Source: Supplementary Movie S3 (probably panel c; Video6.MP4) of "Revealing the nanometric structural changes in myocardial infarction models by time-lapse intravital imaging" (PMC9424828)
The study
The authors image the exposed left ventricle of living mice with a two-photon microscope, using a tissue stabilizer (a ring with a coverslip resting on the heart) and triggering from the ECG, to look at heart muscle cells at subcellular scale.

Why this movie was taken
It is part of testing the imaging method. Acquisition is triggered by the R peak of the ECG after a fixed delay (0, 5, 10 or 20 ms in the four parts; probably 10 ms here), so each frame is meant to fall at the same phase of the contraction cycle. Red is di-2-anepeq, an injected membrane dye that labels the outer membranes and transverse tubules of heart muscle cells. Single panel, 140 frames; the printed clock runs from 0 to 22.517 s, about 0.16 s per frame on average. Scale bar 20 µm.

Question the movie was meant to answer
How do the position, shape and sharpness of the labelled tissue compare from frame to frame when acquisition is tied to the ECG?

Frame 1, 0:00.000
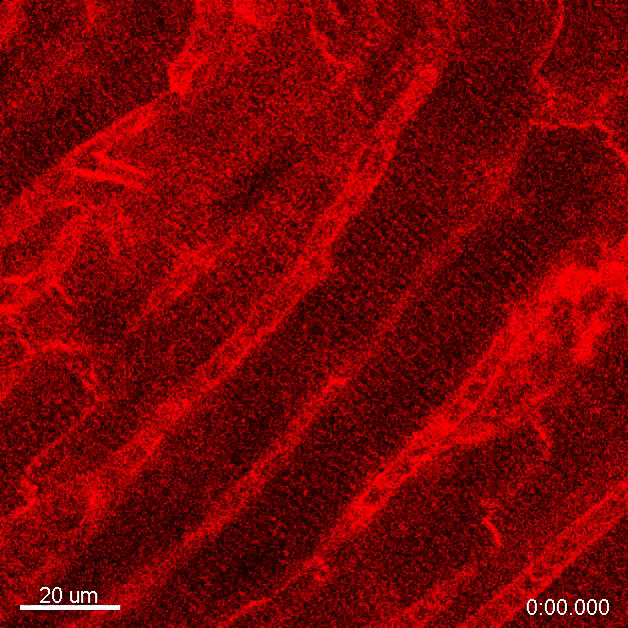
The left ventricular wall is seen here at the level of individual heart muscle cells: long, parallel cardiomyocytes, roughly 15 µm wide, with interiors much dimmer than their edges. Di-2-anepeq inserts into membrane, so it lights the sarcolemma and the narrow spaces between cells, where capillaries probably add to the thicker, double-edged strands. Fine cross-banding about 1.9 µm apart fits transverse tubules, which carry the action potential inward to trigger calcium release at each sarcomere. The short, stepped lines crossing the fibre direction could be intercalated discs, the end-to-end junctions that transmit force and current, though membrane dye alone cannot prove it.

With each beat these cells shorten and thicken together, and the wall also shifts and twists. The R peak marks ventricular depolarisation, and force follows after calcium release. A delay of probably 10 ms would therefore catch cells near the start of contraction. The band spacing agrees: it lies at the lower end of the roughly 1.90–2.15 µm sarcomere length reported for arrested mouse hearts [PMC6126089], so the cells are not strongly shortened. At about 0.16 s per frame, the movie probably samples about one beat per frame, testing whether the tissue returns to the same place and shape.

In this first frame the borders run continuously and without obvious shearing, so the cells moved little while being scanned. This is the reference for later beats.

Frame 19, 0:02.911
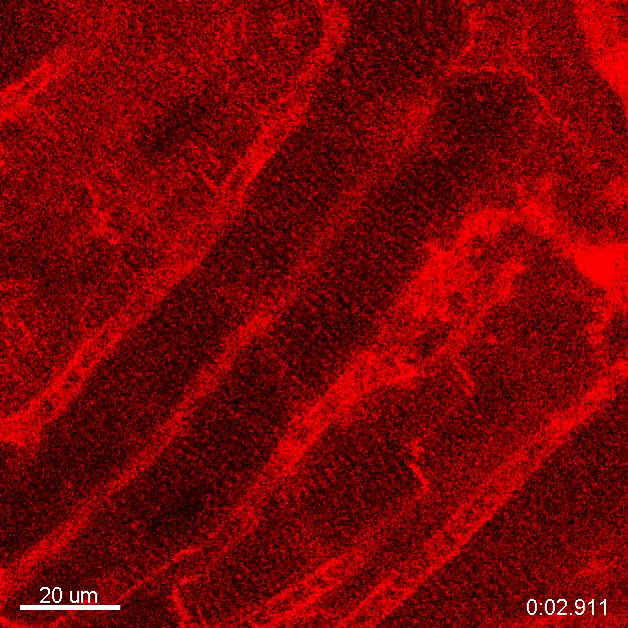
The muscle sheet is rocking almost as a unit: on about every third gated beat it swings sideways, obliquely to its fibres, and then returns. The swings recur about every 0.5 s and shrink from roughly 20 µm to about 7–10 µm. Beneath the rocking the sheet also creeps, by about 10 µm since the second beat, so the stepped cross-lines and arched cell border now lie roughly 19 µm from where they began.

The cells themselves show no obvious shortening. The marks keep their separation, and T-tubule bands stay close to 1.9 µm apart, as expected if each beat is caught at a similar contractile state.

ECG triggering fixes cardiac phase, not respiratory position, and a cycle near 120 per minute would suit ventilation; one ventilated mouse preparation ran at 95 breaths per minute [PMC6079295]. Lung inflation there moved the stabilised wall mainly in depth, however, so breathing remains probable rather than shown for this lateral swing.

The sheet probably also moved in depth, because the forked membranes near one edge faded rather than simply travelling. The intensely labelled body that swings in could be a vessel or dye-rich connective tissue. Motion within most scans stayed modest, although borders bend together at 0.329 s.

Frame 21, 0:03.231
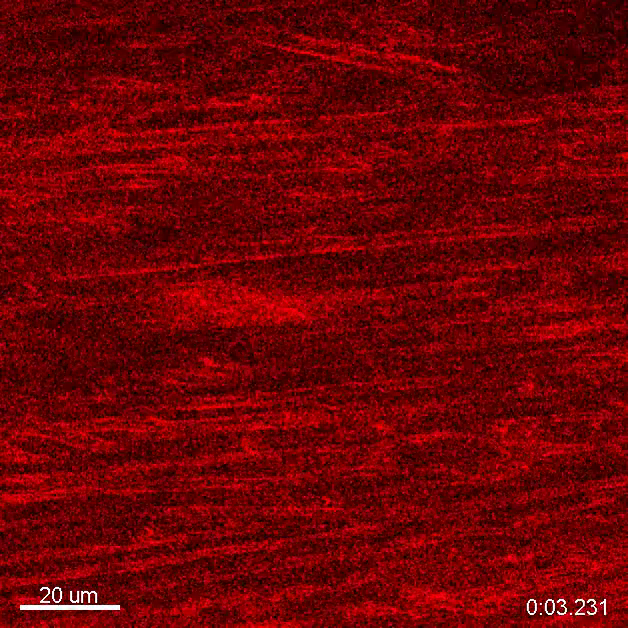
The muscle wall first makes another sideways swing, then is caught moving fast. By 0:03.074 the stepped cross-lines have moved together by roughly 8 µm, mostly sideways, while the slow creep continues, and most borders stay sharp. This is the rocking of the earlier beats rather than a reversal of the slide.

On the next gated beat the oblique borders, broad dim cell interiors and T-tubule banding are lost, replaced by thin, nearly parallel streaks across the whole field. Di-2-anepeq signal falls only about a tenth, so labelled muscle is still in or near focus. Cardiomyocytes cannot realign within 0.16 s, so the likeliest reading is that the wall swept past while it was being scanned, drawing its membranes out into streaks. These should not be read as fibre direction.

The wall was probably in vigorous contraction or relaxation, reached through a mistimed trigger or an irregular beat, or was pushed by a breath. The near-regular clock interval does not settle which. A jump to a layer with different fibre orientation is possible, but would not by itself explain losing the cell outlines.

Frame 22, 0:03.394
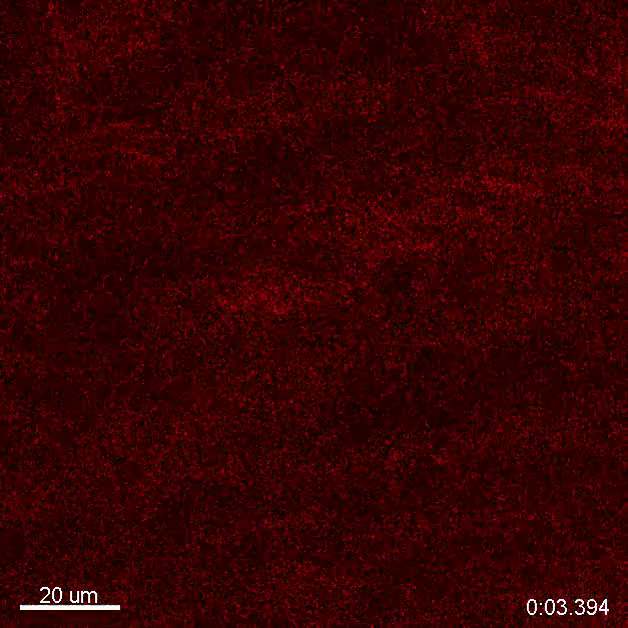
The muscle wall has probably moved along the optical axis, carrying the well-labelled cardiomyocytes out of the focal plane. Across the whole field the di-2-anepeq signal drops sharply, and even the streaks disappear; brightening recovers only diffuse mottling, with no sarcolemma or T-tubule banding. Membranes swept sideways would smear but still return much of their signal, so a loss this broad fits a change in depth better. A faint, diffuse patch remains near the place of the previous brighter one, possibly the same dye-rich tissue seen out of focus. Dye loss or bleaching within 0.16 s is unlikely, but only a later recovery would exclude it.

The disturbance now spans two consecutive triggers, which favours a breath pushing the wall over a single mistimed beat, though irregular rhythm remains possible. My earlier note probably gave depth too little weight: the streaks may have come partly from a different layer passing through focus. Contractile state cannot be read here.

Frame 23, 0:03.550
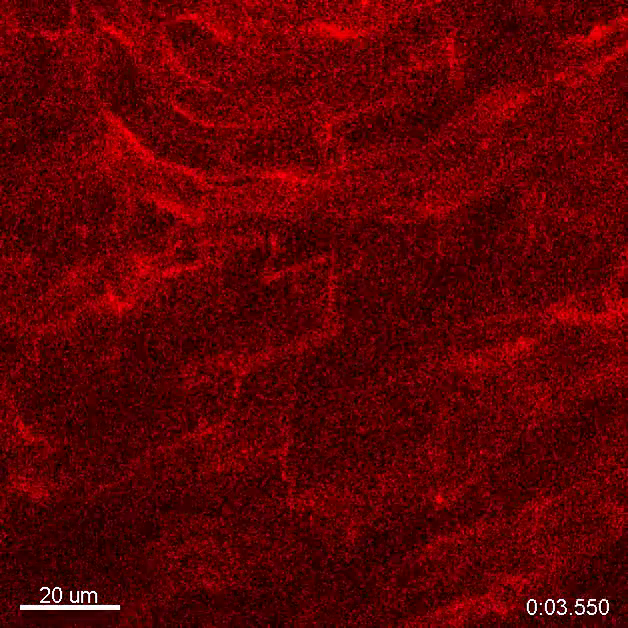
The ventricular wall has swung back into labelled muscle within about one beat, without yet coming to rest. Di-2-anepeq again outlines soft cell borders, dim interiors and short stepped cross-lines, and about four-fifths of the usual signal has returned. Such quick recovery rules out dye loss or bleaching as the main cause of the blackout and supports a reversible displacement, largely in depth.

The return is incomplete: many borders are soft or broken, and T-tubule banding is not resolved, so the plane is off or the tissue still moving. The arrangement does not visibly match the cells followed before the blackout, so a different part of the wall, or a different depth, probably lies in the plane. The strongly bowed borders on one side could be cells or a vessel curving through this layer, or membranes bent by movement during the scan. The cross-lines stay narrow, so some regions were scanned with little blurring.

The excursion spanned only two triggers, roughly 0.3 s. That suits a breath, but a brief rhythm disturbance remains possible; regular recurrence would favour breathing.

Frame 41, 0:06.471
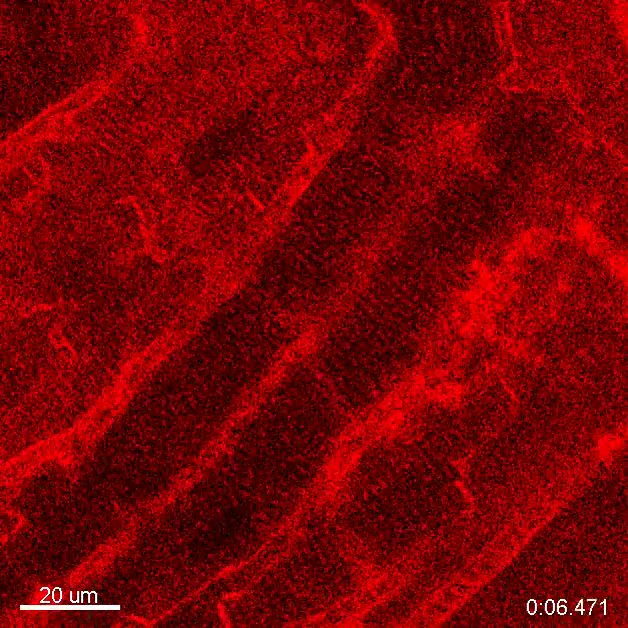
The heart wall is resettling after the displacement, and it rocks as it does so. By about 4.0 s, di-2-anepeq shows sharp sarcolemma, T-tubule banding and jagged steps across the cell ends, strengthening the case for intercalated discs. Compared at matching points of the rocking, the cells move about 22 µm in the next half second, 8 µm in the following one, then only about 9 µm to 6.471 s. This slowing suits viscoelastic resettling of muscle and matrix beneath the stabilizer, or slow withdrawal of whatever pushed it.

On top of this, the sheet swings sideways by roughly 15–20 µm every third beat and returns. T-tubule bands stay near 1.9 µm apart, so the cells are not visibly shortening from beat to beat. At 5.667 s well-separated borders kink together; that image came about 10 ms later than the midpoint between its neighbours, so it probably caught the wall already moving.

Depth drifts too: the dye-rich forked strand loses its clear edges, and dim ovals, possibly nuclei lacking T-tubules, appear within cells.

No blackout occurs on any trigger since. A published ventilated mouse preparation ran at 95 breaths per minute [PMC6079295], so breathing could drive the rocking but is too fast for a lone blackout, which favours an irregular beat or a one-off slip.

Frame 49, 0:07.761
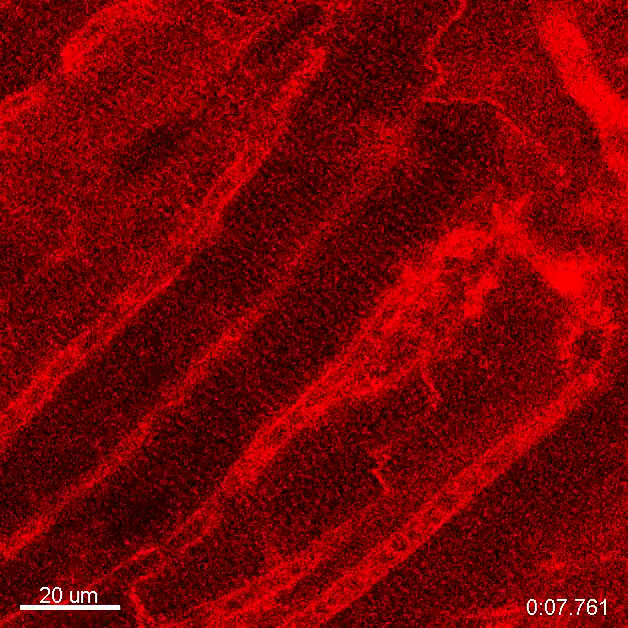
The ventricular wall keeps rocking between gated beats, while the cardiomyocytes within it keep nearly the same dimensions. Two stepped junctions, probably intercalated discs, jump about 15 µm together in one beat, recoil roughly 11 µm by 6.951 s, shift back, recoil about 9 µm by 7.440 s, hold for a beat and return at 7.761 s, ending about 14 µm from their start. The outward swings come every 0.48 s or so, three beats, and are now smaller than before; such a cadence is plausible for ventilation.

T-tubule bands remain about 1.9 µm apart at the start and end of this interval, so contractile state looks similar. The slow slide has almost stopped: at 7.600 s the sheet lies within about 4 µm of where it lay at 2.911 s, shortly before the blackout, so the earlier displacement left little permanent shift.

Depth changes slightly too. Faint junctions in the neighbouring cells fade, while the dye-rich strand resolves into branches. A double-edged strand shows small dark rounded gaps, possibly blood cells in a capillary.

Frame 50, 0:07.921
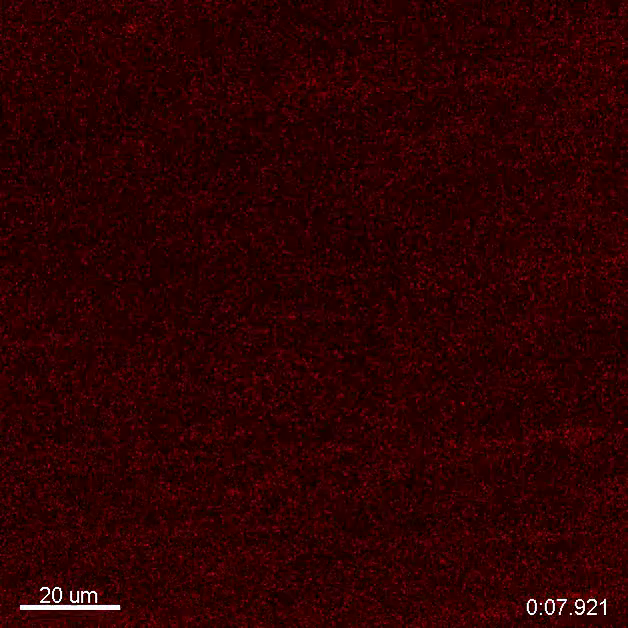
The ventricular wall has apparently left the focal plane again, within about one beat. Di-2-anepeq signal collapses everywhere: cell borders, probable intercalated discs and even the strongly labelled branching strand disappear. Brightening recovers only grain and faint horizontal bands, without the diffuse patch left at 3.394. Sideways motion alone should smear such dye-rich tissue rather than abolish its signal, so a large depth displacement is most likely, perhaps leaving the focus in fluid or poorly labelled tissue. Its direction is unknown, and a brief loss of excitation or detection cannot be excluded from this frame.

This blackout comes about 4.5 s after the last, which weakens the one-off slip I favoured at 6.471. The interval is about nine times the half-second rocking period, so ordinary ventilation alone is a poor fit. An occasional deep breath or gasp, or an ectopic or mistimed beat, could do it, but two events do not establish a rhythm. The 0.16 s clock step is ordinary, so no long pause is evident. Contractile state is unreadable here.

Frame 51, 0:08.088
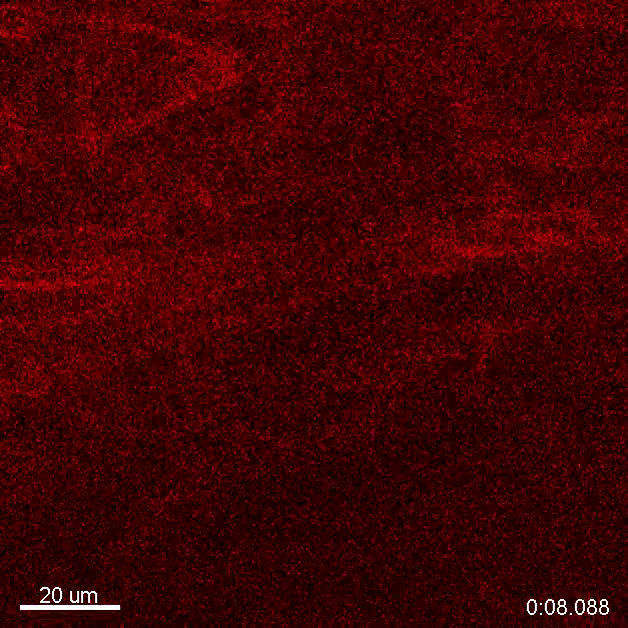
The ventricular wall is probably moving back toward the focal plane but has not reached its resting depth. Di-2-anepeq signal has partly returned as blurred strands and a pointed, arched border about 30 µm across, while cell interiors, T-tubule banding and stepped junctions remain unresolved. Weak, defocused structure fits tissue out of position better than the brief loss of excitation or detection I left open at 7.921, which should have restored a sharp image.

Recovery is uneven, with little structure in about the lower third of the field. The wall may be tilted, so that part of the muscle sheet lies nearer focus, or its depth may be changing during the scan. The arch could be a vessel or cell border, perhaps bent by that motion; it cannot be matched to earlier cells.

This disturbance now spans at least two triggers, like the one near 3.3 s. That recurrence makes a single mistimed beat less likely, and an occasional deep breath or short run of irregular beats more plausible. Shortening cannot be judged.

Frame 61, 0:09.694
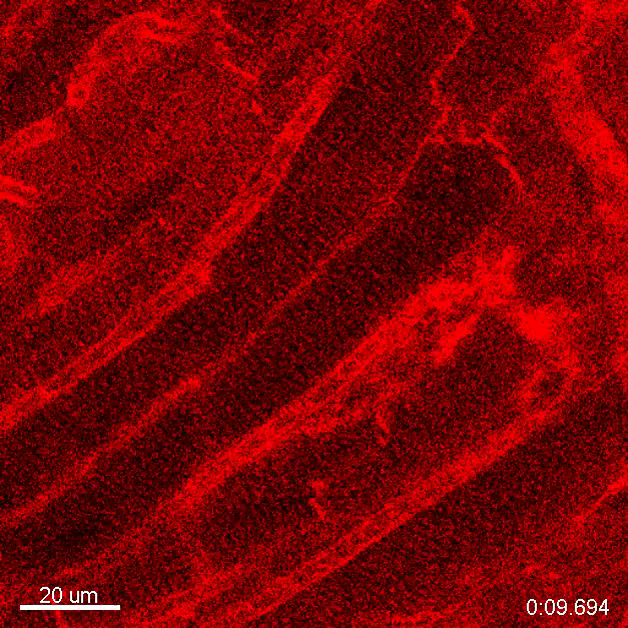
The ventricular wall has returned to the focal plane and is resettling along much the same path as after the first blackout. Muscle with T-tubule banding is already sharp at 8.244 s. By 8.409 s the same jagged, probable intercalated discs and double-edged strands reappear as at 3.876 s, within about 9 µm, so the excursion was reversible and its recovery is stereotyped. The tissue then shifts about 20 µm in one beat and 18 µm over the next two, after which its underlying slide is only a few micrometres per half second. Viscoelastic relaxation of muscle and matrix under the stabilizer could produce this, as could a slowly withdrawn push.

Rocking returns during the slide: by 9.060 and again by 9.533 s the sheet swings roughly 13–18 µm and falls back, the same three-beat cadence as before.

At 9.390 s, neighbouring borders kink at the same scan height, then straighten on the next beat. That image came about 13 ms later than the midpoint between its neighbours, so it probably caught the wall starting to move; the cells themselves had not buckled.

Now T-tubule banding is somewhat fainter and a dye-rich branching strand lies among the cells, which suggests a slightly different depth.

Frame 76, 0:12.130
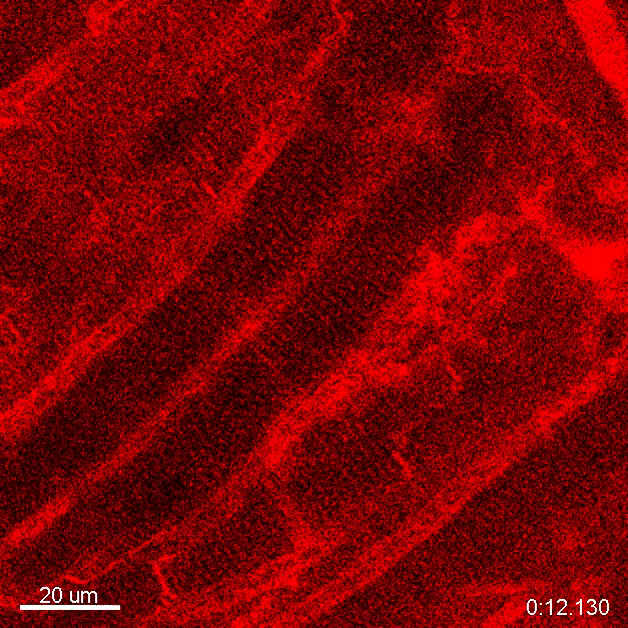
The ventricular wall rocks steadily, carrying the cardiomyocytes with it rather than visibly shortening them. Two short stepped lines, probable intercalated discs, shift together by about 21 µm by 10.023 s and are within 2–3 µm of that place at 10.510 and 11.001 s, but on the beats between they swing back by roughly 15–20 µm. By 11.320 s they have returned about 17 µm. The cycle is close to three beats, about 0.49 s, and persists through this interval with little change in size, as paced ventilation could produce. Beneath it the sheet creeps by only a couple of micrometres per cycle, ending about 14 µm from its start.

The discs remain about 20 µm apart, mostly along the fibres, and T-tubule bands stay near 1.9 µm, arguing against large length changes between these beats. The borders kink together at 11.821 s, when the image came about 10 ms late relative to its neighbours.

The plane drifts in depth too. Double-edged strands, probably capillaries, become diffuse, one cell's jagged end fades, and a dye-rich body grows prominent. If blackouts recur about every 4.5 s, the next is due near 12.4 s.

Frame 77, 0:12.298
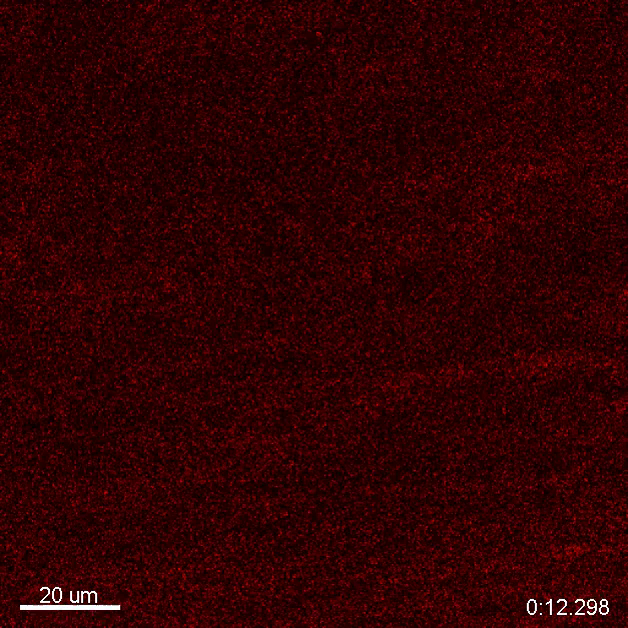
The ventricular wall has again left the focal plane within about one beat, close to the time I projected. Di-2-anepeq signal collapses across the field, taking with it the cell borders, the short probable intercalated discs and even the dye-rich body. Brightening brings back only grain and faint, shallow-slanting bands, which may be defocused or motion-smeared membrane. As before, loss of such strongly labelled tissue points mainly to movement in depth.

The darkest frames now fall about 4.5 and 4.4 s apart. Three near-regular events make a chance ectopic beat or one-off slip unlikely and favour a recurring push on the heart. Slow, deep breaths or gasps under anaesthesia are the likeliest source, although a periodic rhythm or trigger fault remains possible. If so, the smaller half-second recoils need another cause or a separate ventilatory rhythm.

The clock step is an ordinary 0.168 s, so cardiac gating continues without holding the wall's position. Shortening cannot be judged here, and recovery has yet to be seen.

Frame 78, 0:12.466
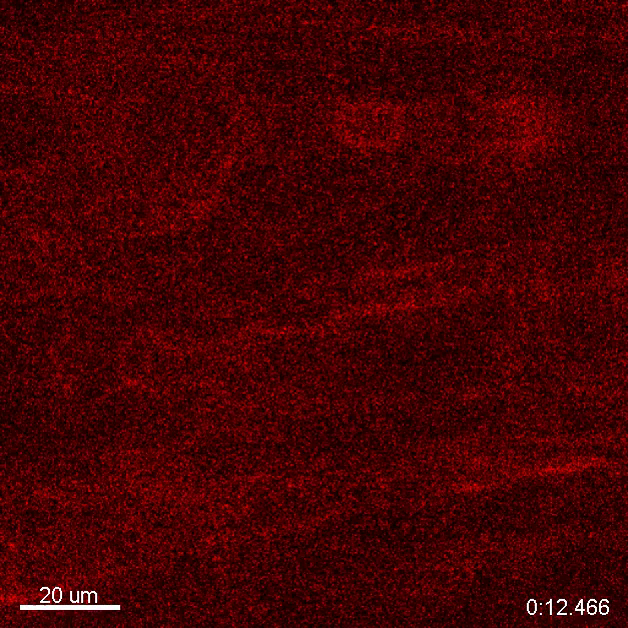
The ventricular wall is probably starting back toward the focal plane but is still well short of its resting depth. Di-2-anepeq returns only as faint, shallow-slanting bands, one strand roughly 30 µm long and two diffuse patches, with no clear cell outlines, T-tubule banding or stepped junctions. The patches suggest labelled tissue above or below focus. The bands could be defocused borders, membranes drawn out by motion during the scan, or a layer with another fibre direction, so they are not a safe guide to cell alignment.

This third disturbance, like the earlier two, affects at least two consecutive triggers, so the push outlasts a single beat. Both clock steps here are 0.168 s, showing no premature beat or long pause, although the clock records acquisitions, not every R peak. A slow deep breath or gasp therefore remains the best guess. The signal has recovered about as far as at 8.088, the matching beat of the second disturbance, so the two excursions unfold alike. Shortening remains unreadable.

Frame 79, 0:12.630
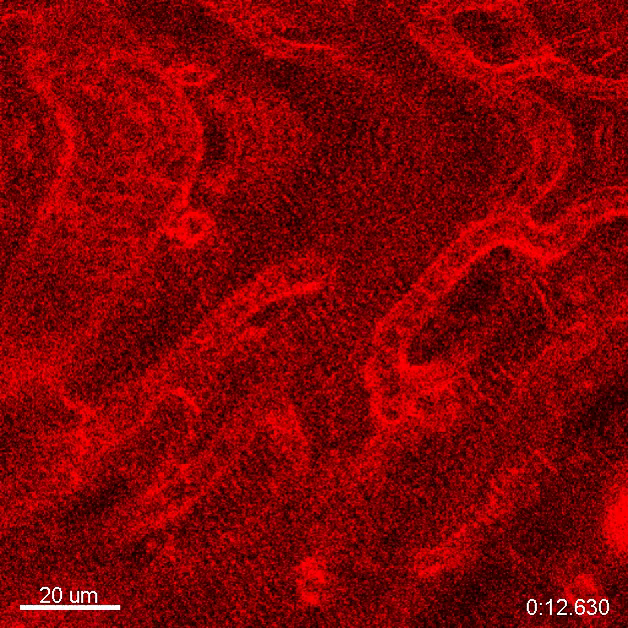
The ventricular wall has returned to the imaged layer within one beat but is probably still swinging sideways. Di-2-anepeq again marks cell borders, double-edged strands about 7 µm wide that are probably capillaries, and fine stripes about 1.9 µm apart that fit T-tubules, so muscle is back in sharp focus and this third excursion was also reversible. It disrupted two consecutive triggers, much like the first, which strengthens the case for a stereotyped push such as a slow deep breath or gasp.

Well-separated borders and strands across the upper tissue bow the same way at nearly the same scan height. The wall therefore probably lurched and reversed during the scan, bending membranes that are straighter in life. This makes motion a likelier cause of the bowed borders at 3.550 than I allowed. Small rings 6–9 µm across could be capillaries cut crosswise or loops drawn by that movement.

The earlier stepped junctions cannot be matched, so the exact layer is uncertain. The band spacing argues against strong shortening, but movement within the scan can distort it.

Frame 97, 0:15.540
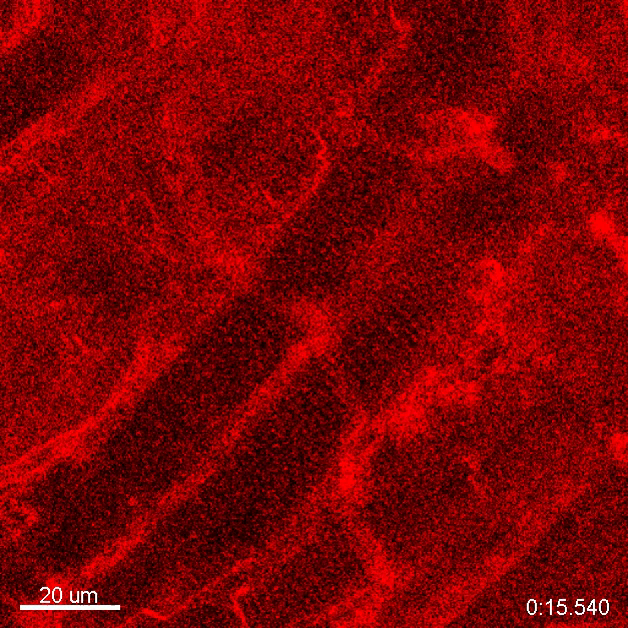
The ventricular wall is back in the imaged layer and settling for a third time, still rocking as it does so. By 12.784 s the bowed borders have straightened, which supports motion during the scan as the cause of the bowing, and the jagged probable intercalated discs seen early in the two previous recoveries are back. Compared at half-second intervals from 13.111 s, which largely follow one phase of the rocking, the tissue then moves roughly 19, 5, 6, 3 and 1 µm, consistent with viscoelastic resettling. Between those beats it still swings sideways by about 10–20 µm every third beat.

The borders' tilt alternates between steep and shallow, by about 15°, until 15.053 s, and separate borders bow at 14.087 s. Cardiomyocytes cannot reorient so fast and reversibly. The steep, bowed image at 14.087 s came about 13 ms late relative to its neighbours, so small timing differences probably catch the wall at different points in the onset of motion, each skewing its scan differently. T-tubule bands stay near 1.9 µm apart.

Edges soften and the clearest stepped junctions leave view, suggesting slow drift in depth too. No blackout occurs in this interval. If the rhythm holds, the next is due near 16.7 s.

